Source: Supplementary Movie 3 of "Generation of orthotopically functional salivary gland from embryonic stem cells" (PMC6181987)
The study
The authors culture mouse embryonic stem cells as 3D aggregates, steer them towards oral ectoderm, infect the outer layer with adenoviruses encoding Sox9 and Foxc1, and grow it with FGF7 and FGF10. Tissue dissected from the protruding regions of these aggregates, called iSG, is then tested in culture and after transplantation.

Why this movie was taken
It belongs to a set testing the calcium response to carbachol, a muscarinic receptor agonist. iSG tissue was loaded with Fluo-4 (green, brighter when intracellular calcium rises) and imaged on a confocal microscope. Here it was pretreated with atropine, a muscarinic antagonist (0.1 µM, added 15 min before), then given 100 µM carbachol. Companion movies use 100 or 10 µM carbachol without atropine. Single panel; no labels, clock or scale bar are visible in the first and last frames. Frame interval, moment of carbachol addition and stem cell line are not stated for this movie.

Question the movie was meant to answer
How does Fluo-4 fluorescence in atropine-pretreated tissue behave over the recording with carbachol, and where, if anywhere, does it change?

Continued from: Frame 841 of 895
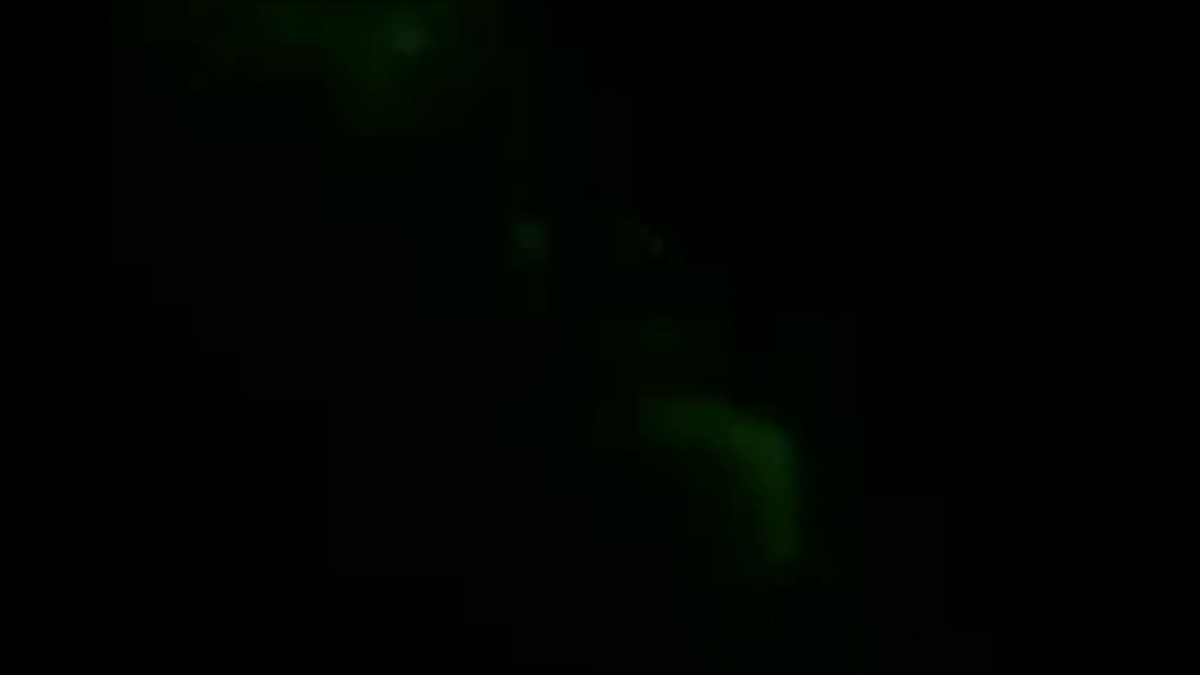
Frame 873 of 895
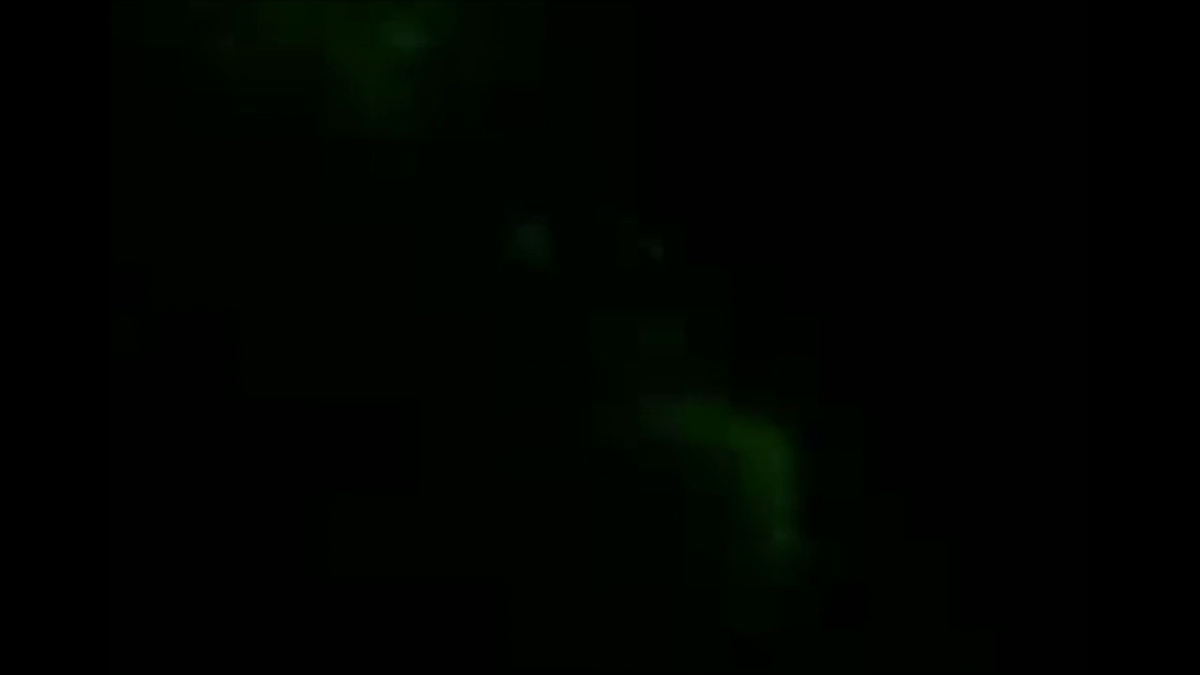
The iSG tissue stays at its resting calcium level at about 98% of the recording. Fluo-4 at the bend of the band holds steady, and so does the broad distant piece. The small spot at the limb tip looks distinct again, but its average signal does not rise. It sharpens in one step near frame 853, when the whole video picture is refreshed, so compression explains it better than calcium release in those cells.

The dye's properties help, with limits. The maker's dissociation constant for Fluo-4 is 0.345 µM, but a cell-free assay measured 1.76 µM and argued that values in cells are also higher (PMC5072694). Either would leave resting cells dim and let a rise to several hundred nanomolar brighten them a few-fold. The companion iSG tissue, which about doubled its Fluo-4 with 100 µM carbachol, shows that such a signal is visible in this preparation. A response of that size would therefore stand out here, though a slight one might not. If carbachol was added during this recording, the simplest reading is that atropine kept muscarinic signalling below the level needed for a broad release. Unresponsive cells in this piece remain the main alternative.

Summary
In native salivary acinar cells, muscarinic receptors act through Gq, phospholipase C and IP3 to release endoplasmic reticulum calcium, and store-operated entry then sustains the rise (PMC12939591). The calcium opens chloride and potassium channels that drive fluid secretion. Carbachol starts this pathway, and atropine competes with it at the receptor.

The atropine-treated iSG tissue showed no tissue-wide calcium response. Fluo-4 was low in the curved band and the distant piece from the start, and a small early sharpening by frame 17 was compression and never grew. From frame 17 to 873 the bend lost about 30% of its signal, faster before about frame 395 than after, with no wave, plateau or shared peak. Bleaching, dye loss or focus drift probably explains this. The only quick rise unlike a video refresh was small and local, at the limb tip near frame 455. The tissue drifted slowly in one direction throughout. If carbachol was present, most cells probably made too little IP3 for visible release.

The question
Fluo-4 fluorescence stays low and declines, with no evoked rise in the band or the broad distant piece. The companion recordings show what was missing. With 100 µM carbachol alone, iSG tissue brightens from about frame 253, about doubles by frame 285 and is only halfway back by frame 379. With 10 µM it starts around frame 265 and brightens by about a third near frame 319. The same stretch is flat or falling here.

The movie answers clearly that a large, shared response was absent, though weak rises in dim cells could be missed. Together with the companions it supports muscarinic block if all three followed one schedule. It does not prove it, because the addition time is unstated, each movie shows a different piece of tissue, and no later stimulus shows that these cells could respond.

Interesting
First, the limb tip brightens by roughly 15% between about frames 449 and 457 and returns by about frame 550, with a weaker lift from about frame 655. Neighbouring cells do not follow. It could be a small calcium event in cells that partly escape block or fire spontaneously, but focus or compression could mimic it (low confidence). Raw data with a calcium-insensitive dye, with and without carbachol, would test this.

Second, a spot on the distant piece and another between it and the band brighten by about a quarter from frame 17 to 505 while the tissue around the first fades. The gain is clear, but it starts before frame 250 and is gradual, so slow focus change or stressed cells with rising calcium fit better than a carbachol response (low confidence on cause). Z-stacks and ratiometric imaging with a death marker would separate these.

Third, the band and spots drift steadily the same way, and the distant piece moves about two-thirds as far. Both companion tissues drift too. Stage or medium drift probably dominates, though slow tissue deformation could add to it (low confidence). Fixed beads and a membrane dye would separate them.

